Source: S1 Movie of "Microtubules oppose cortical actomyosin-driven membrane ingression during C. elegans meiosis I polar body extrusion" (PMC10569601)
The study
The authors use live spinning disk confocal imaging of C. elegans oocytes to ask what the kinetochore proteins KNL-1, BUB-1 and CLS-2 (a CLASP family microtubule regulator) do during meiotic division and polar body extrusion. Earlier work reported these proteins at kinetochores and in small structures called linear elements.

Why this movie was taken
It is part of the basic description of the three proteins, with no knockdown or drug described. Columns, left to right: GFP fusions to CLS-2, BUB-1, KNL-1 (cyan). Top row: oocytes in utero, from nuclear envelope breakdown to the end of meiosis I. Middle row: oocytes ex utero, from meiosis I metaphase to the end of meiosis II. Bottom row: mCherry::H2B (magenta, chromosomes), apparently of the same ex utero oocytes. Projections of all focal planes, 1 µm apart; Methods give 20 s intervals in utero and 10 s ex utero. No clock or scale bar is seen in the supplied frames. Some panels are black by the last frame, presumably because those recordings are shorter.

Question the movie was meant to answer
Where in the oocyte is each protein, and does its distribution change over the meiotic divisions?

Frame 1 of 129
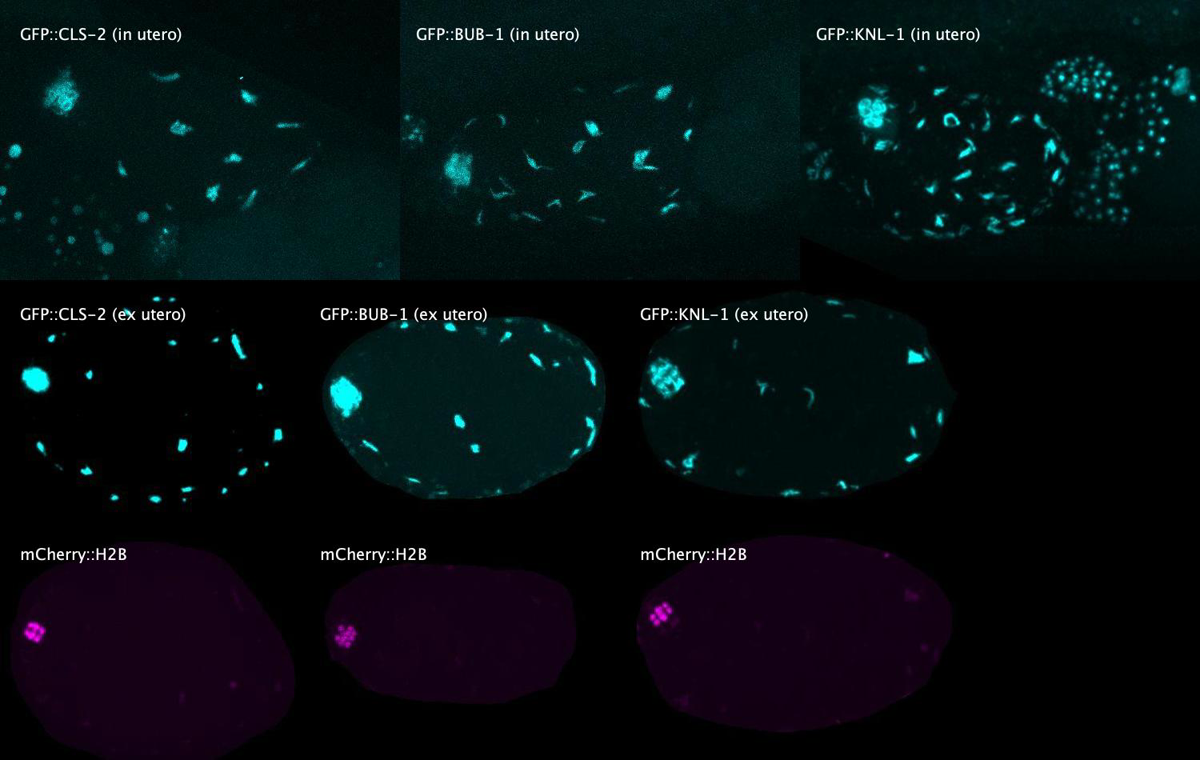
These are C. elegans oocytes dividing without centrosomes. Each carries six paired homologs (bivalents) and must segregate them twice, discarding half each time into a polar body, on a small spindle held against the cortex, normally at the future anterior end. On these holocentric chromosomes, KNL-1 is known to form cup-shaped kinetochores around each bivalent and to recruit BUB-1, which in turn helps bring in the microtubule regulator CLS-2; BUB-1 and CLS-2 also occupy a KNL-1-independent ring between the homologs (PMC10005782). The movie asks where each protein sits and whether those places change as division proceeds.

The ex utero oocytes are in meiosis I before anaphase: H2B marks one tight cluster of separate bivalents near one end of the cell, with no sign of segregation. All three GFP fusions concentrate at that site. KNL-1 resolves into discrete units there, consistent with cups around individual bivalents, whereas CLS-2 and BUB-1 merge into a single mass, partly through saturation. The in utero oocytes also have one large chromosome-associated cluster, probably soon after nuclear envelope breakdown.

All three proteins also occupy rods and patches far from the chromosomes, the linear elements. Ex utero, many line the cell edge, indicating a cortical pool; those over the interior may be cortical too, since the planes are projected. The many small, even-sized dots ahead of the KNL-1 oocyte in utero lie outside it and are probably sperm in the spermatheca. A separate granular, nucleus-like body lies apart from the chromosomes in the CLS-2 panel and probably belongs to a neighbouring cell.

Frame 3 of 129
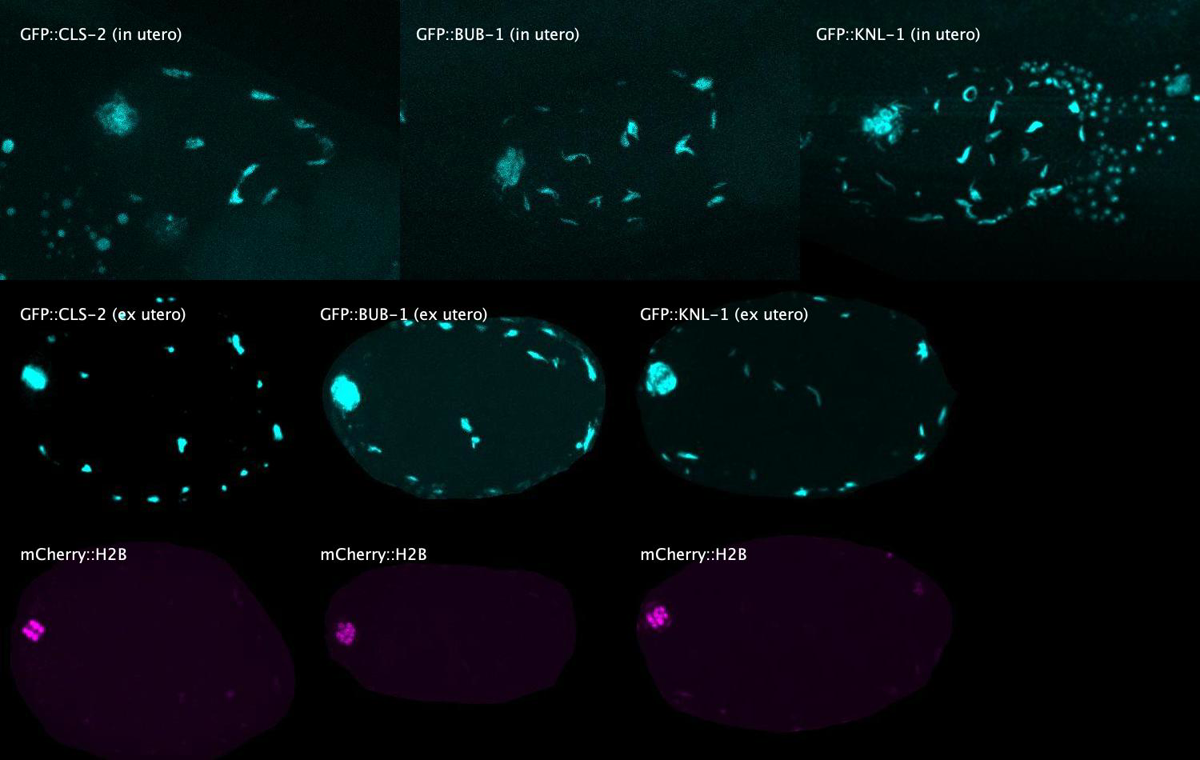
The in utero oocytes are probably being ovulated. Their chromosome clusters and linear elements shift together in one direction, as if the whole cell were moving. In the CLS-2 oocyte the chromosome end advances much farther than the opposite end, so the cell is also being deformed, probably by gonad sheath contraction. The KNL-1 oocyte pushes its front among the small dots, which begin to wrap around it, as expected if they are sperm in the spermatheca. The chromosomes would then lie at the trailing end, away from the end that meets the sperm first. The linear elements persist through this displacement, so they are fairly stable structures rather than transient clumps.

Ex utero, bivalents remain together and all three proteins keep both pools. In the CLS-2 oocyte, H2B now resolves into two parallel bars, and the KNL-1 cluster looks tighter. Spindle reorientation or shortening could explain both, but so could a change in viewing angle; clear anaphase separation is not yet visible.

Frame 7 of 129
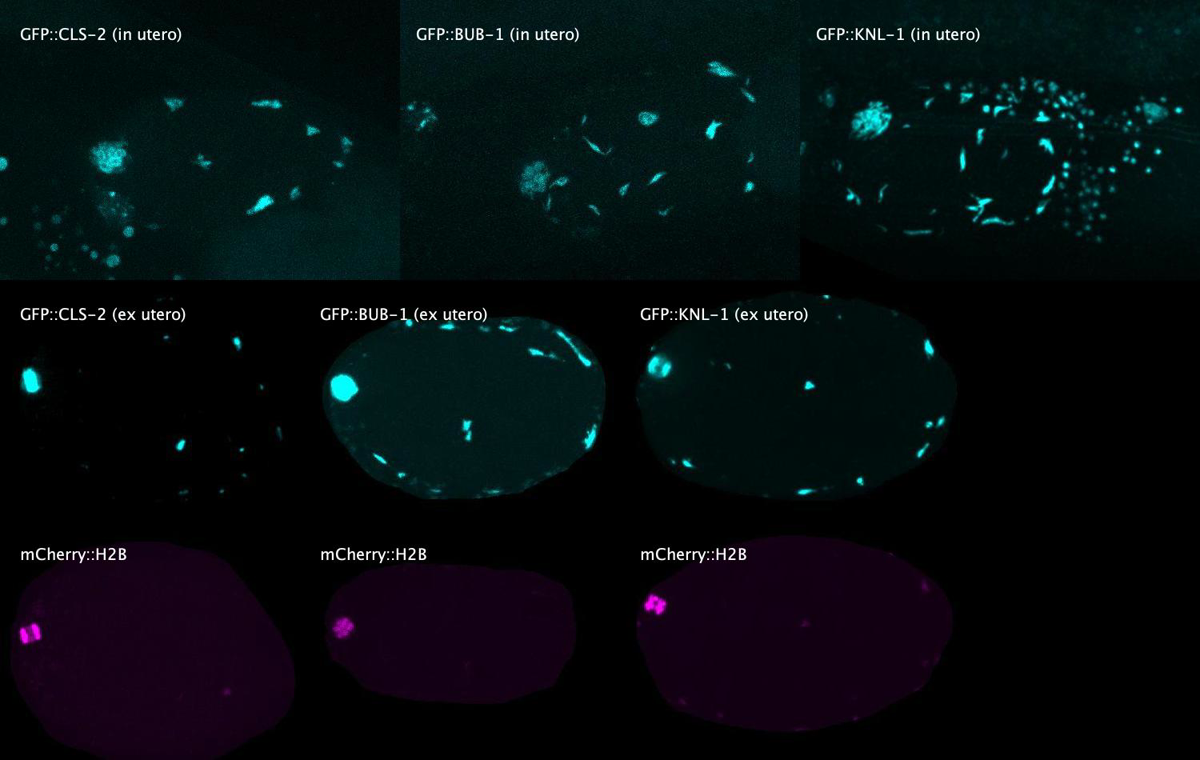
The CLS-2 oocyte ex utero is now probably entering anaphase I. H2B's two bars have become cleaner and slightly farther apart, with one nearest the cortex, so the spindle axis has turned toward the cell edge. The parallel bars I left open earlier therefore probably reflected this progression, not just viewing angle. CLS-2 remains a bright, compact mass at the chromosomes, but saturation hides whether it lies on or between them.

At the same time, CLS-2's linear elements fade where they sit, the smaller ones vanishing first, with no visible movement toward the spindle. This suggests local disassembly, perhaps driven by falling Cdk1 activity as anaphase starts. Bleaching could contribute.

KNL-1 now forms two opposed groups with a gap between them, while H2B is also pulling into two masses: probably aligned cups at late metaphase or anaphase onset. Its remaining elements, like BUB-1's, mostly persist. The BUB-1 oocyte still has a rosette of chromosomes, so it may be earlier or viewed end-on.

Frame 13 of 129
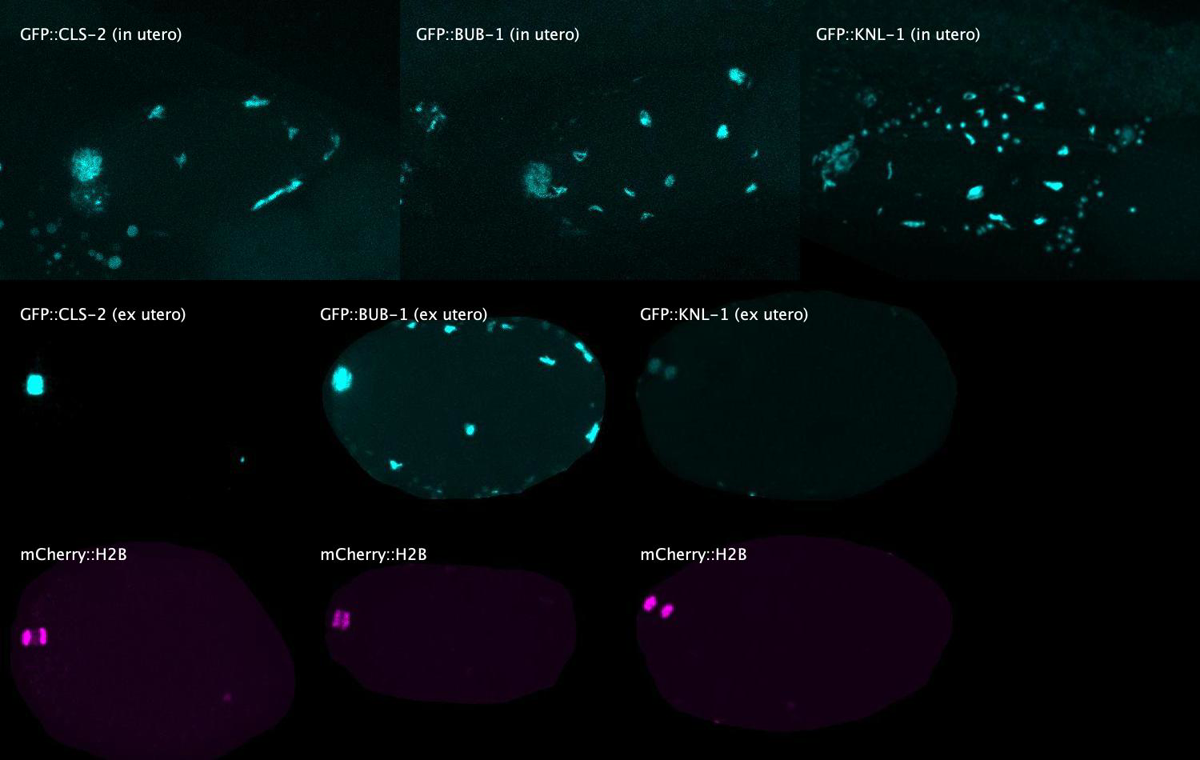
The KNL-1 oocyte ex utero has entered anaphase I: H2B has split into two well-separated masses, and KNL-1's linear elements dissolved in place within a few frames (roughly 20–40 s, if frames are 10 s apart). KNL-1 also fades sharply at kinetochores, leaving two faint patches on the separating chromosomes. Such abrupt loss, while H2B stays bright, argues against bleaching and for a cell-cycle switch releasing KNL-1, probably falling Cdk1 activity and phosphatase action.

CLS-2's elements are also nearly gone, but its main pool stays intense. It now appears centred between the parting H2B bars, consistent with concentration on the central spindle, where a microtubule stabiliser could help push chromosomes apart; saturation blurs the boundary.

The BUB-1 oocyte lags: its rosette has become two close bars, probably through spindle rotation around anaphase onset, and its elements persist, though some have shortened into compact patches. In utero oocytes also keep their elements, fitting an earlier stage.

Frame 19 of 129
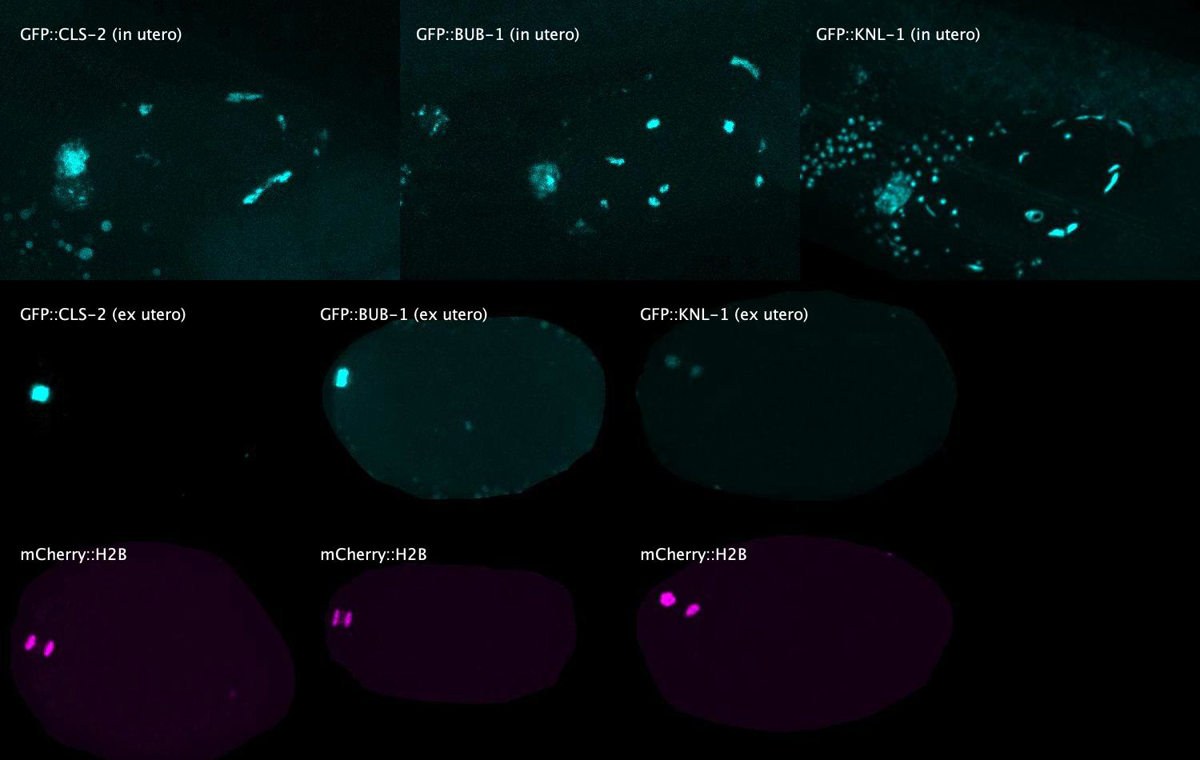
The BUB-1 oocyte ex utero has now entered anaphase I: H2B has resolved into two clean, separated bars, and BUB-1's linear elements have dissolved in place, leaving only faint remnants. Each fusion has thus lost its elements at its own oocyte's anaphase onset, at different points in the movie, which favours a cell-cycle trigger over bleaching. BUB-1's chromosome-associated pool stays bright and narrows to a bar centred between the homologs, unlike the faded KNL-1. This fits the ring of BUB-1 between homologs that is known not to need KNL-1 (PMC10005782), though saturation limits the comparison.

CLS-2 has compacted into a block between the separating bars, strengthening the central-spindle reading. KNL-1's chromosomes move farther apart and its signal on them stays low; a brief dip and partial recovery coincides with a change in H2B, so it is probably the oocyte rolling or shifting focus rather than reloading.

In utero, elements persist. The KNL-1 oocyte has advanced past most of the probable sperm, which now lie around and behind its chromosome end. Its larger elements, one ring-shaped, trace its leading periphery, supporting a cortical location.

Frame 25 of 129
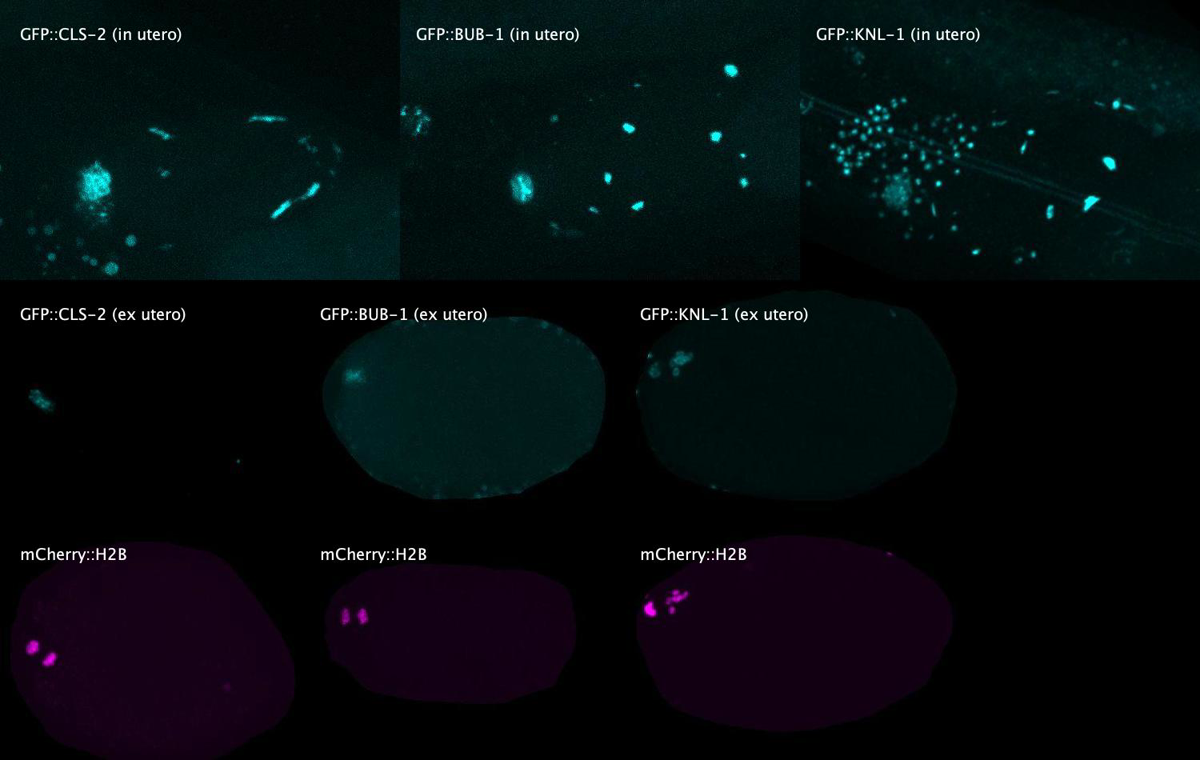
The KNL-1 oocyte ex utero is probably moving from meiosis I into meiosis II. Its inner H2B mass breaks into separate bodies, as if chromosomes were loosening for a second spindle, while a compact set stays at the cortex and is presumably the future first polar body. KNL-1 returns as small patches on the inner set and, more weakly, near the outer one. This suggests kinetochores reassembling, probably as Cdk1 activity rises again, and shows that the earlier loss was reversible.

BUB-1 and CLS-2 abruptly leave the central spindle within a few frames. BUB-1 fades as its H2B bars move farther apart, though its cytoplasmic signal holds, so bleaching is unlikely. CLS-2 weakens to a broken band spanning its two chromosome sets, whose separation has nearly stopped. Its strongest accumulation thus accompanied segregation.

In utero, elements remain, but many BUB-1 and KNL-1 rods, and the KNL-1 ring, become compact patches. The ex utero BUB-1 elements shortened before dissolving, so compaction may precede disassembly.

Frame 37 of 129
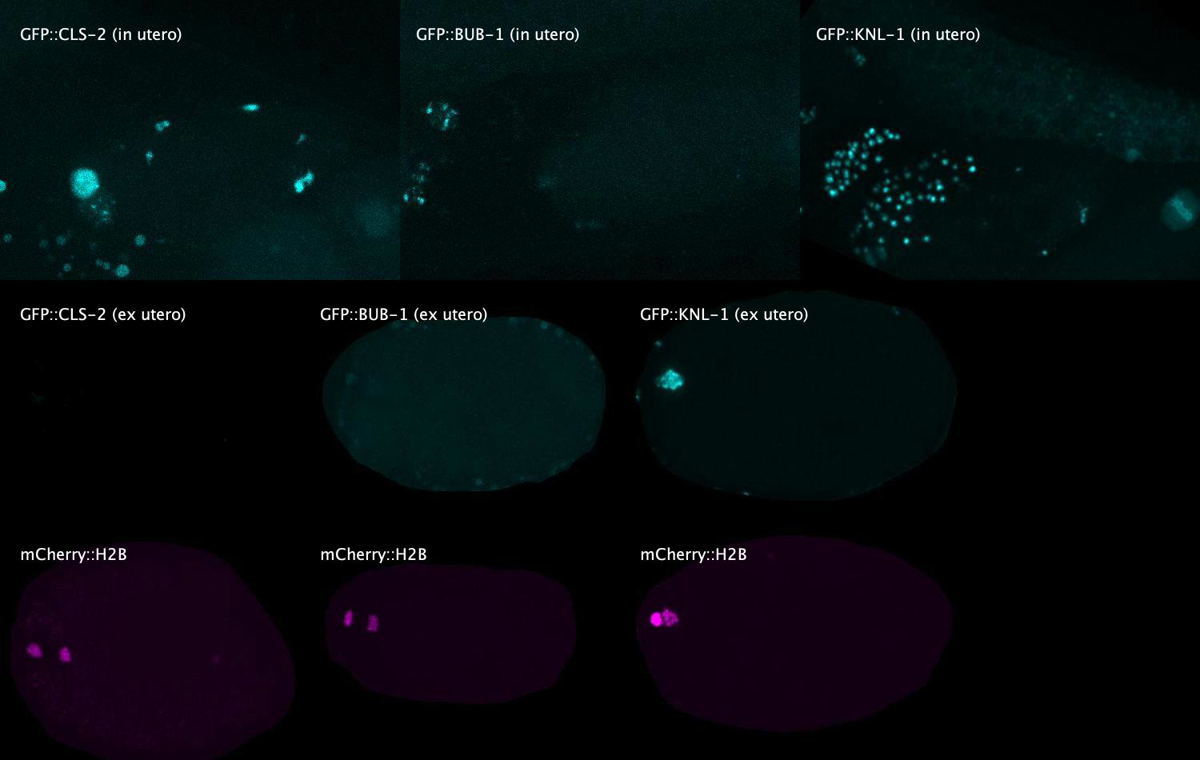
The in utero oocytes now show that element loss is not an ex utero artefact. BUB-1's linear elements dissolve while its chromosome-associated pool narrows to a bar, and that bar fades only a few frames later. KNL-1 first resolves into two parallel bands, consistent with kinetochores on either side of aligned bivalents. These then fade, and most of its elements go at about the same time. Both oocytes have therefore probably entered anaphase I. CLS-2 lags: its elements shorten into patches, but its spindle-associated mass stays bright and becomes rounder.

Ex utero, KNL-1 reloads strongly onto the inner chromosomes as they gather beside the presumed polar body, so kinetochores are rebuilding for meiosis II. No rods have clearly returned with them. CLS-2 leaves the inner set first and lingers on the outer one before becoming almost undetectable, and BUB-1 fades to a faint trace. Yet both H2B pairs move farther apart. In the CLS-2 oocyte separation restarts after its pause and grows by about half, so late separation proceeds without much visible CLS-2.

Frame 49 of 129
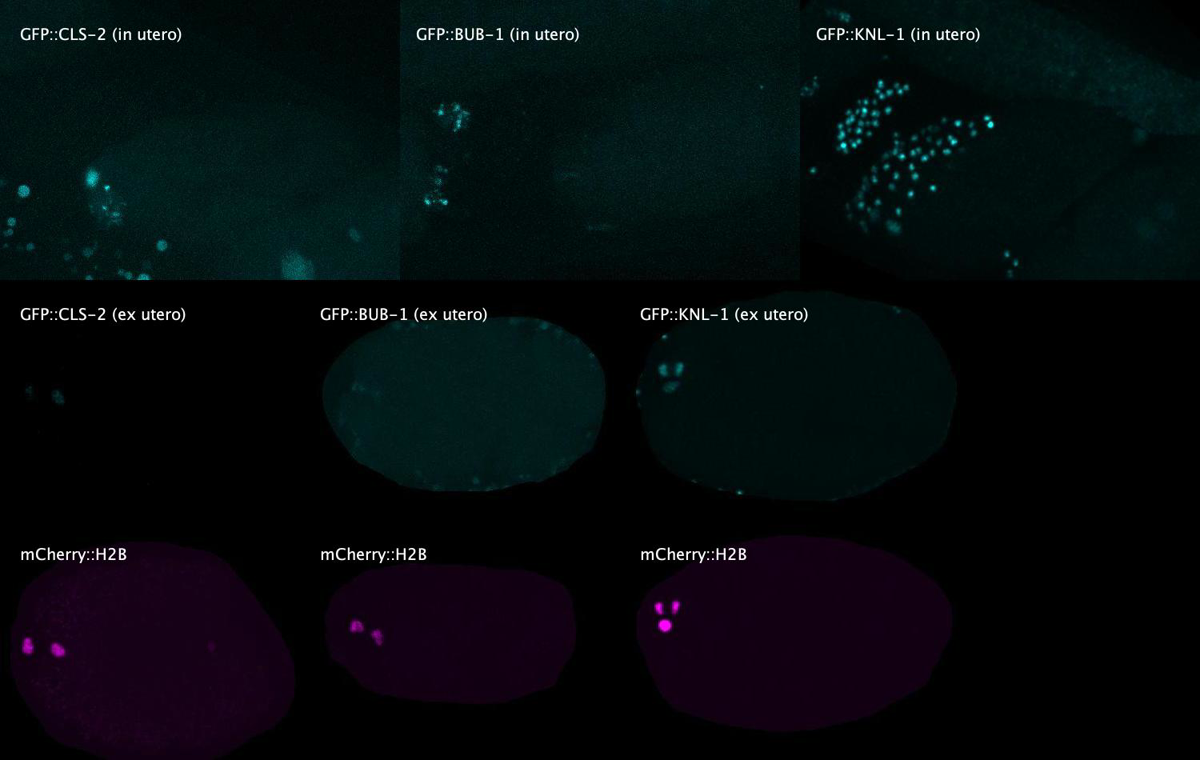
The KNL-1 oocyte ex utero has entered anaphase II. Its inner chromosomes align with KNL-1 in two parallel bands, then H2B splits into two bars. The third, compact H2B mass beside them does not divide, supporting its identity as first polar body chromatin. KNL-1 drops sharply as the bars part, leaving weak patches on all three masses. Kinetochore unloading therefore recurs at the second division, fitting a switch reset between divisions; no rods clearly returned beforehand.

In utero, CLS-2 now follows the course seen ex utero, probably entering anaphase I. Its elements shrink and vanish in place, the largest last, while the rounded spindle pool narrows to a bar, then dwindles to a small spot. The in utero KNL-1 oocyte is a step ahead: two faint chromosome sets move apart among the sperm, and at the end of the interval KNL-1 starts to rise again on the inner one, so its reloading is not an ex utero artefact either.

Ex utero, faint CLS-2 reappears at both chromosome sets, and perhaps BUB-1 at its own, probably early reloading for meiosis II.

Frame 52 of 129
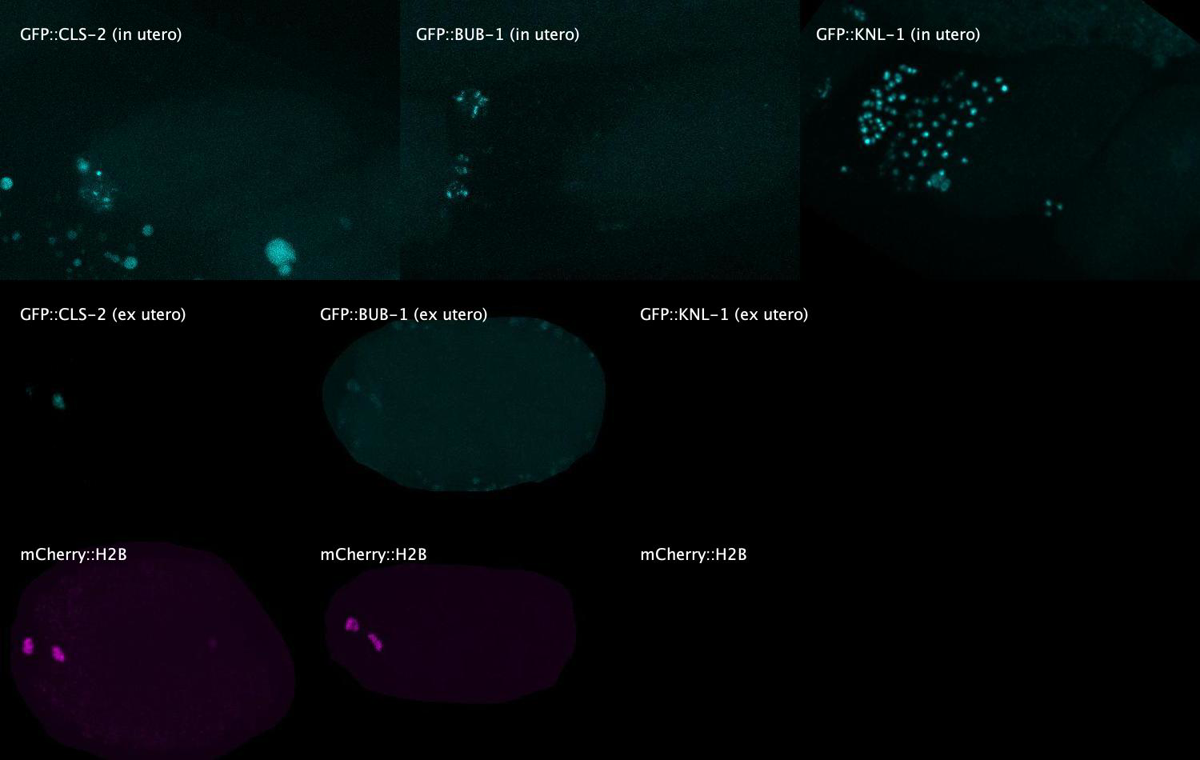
The KNL-1 oocyte ex utero carries anaphase II further before its recording ends. The H2B bar nearer the polar body shifts little while the other moves inward, so separation is mostly by the set probably kept by the egg. The first polar body chromatin stays single. KNL-1 remains on all three masses as weak patches, so unloading at anaphase II looks incomplete over this interval.

In utero, KNL-1 reloads strongly on the inner chromosomes. Their single patch opens into a cluster of bright bodies among the sperm, while the outer set stays faint. This repeats the egg-side rebuilding seen ex utero, again without rods.

In the CLS-2 oocyte ex utero, CLS-2 strengthens on the inner chromosomes but stays faint on the outer set, a bias that suggests the presumed polar body is short of CLS-2 or the signals that load it. BUB-1 becomes slightly clearer at its chromosomes, as its inner H2B mass lengthens.

In utero, CLS-2's compact spot dims further. The granular cluster beside it is unchanged and has been there since before anaphase, so it is probably a neighbouring cell's nucleus rather than the oocyte's chromosomes.

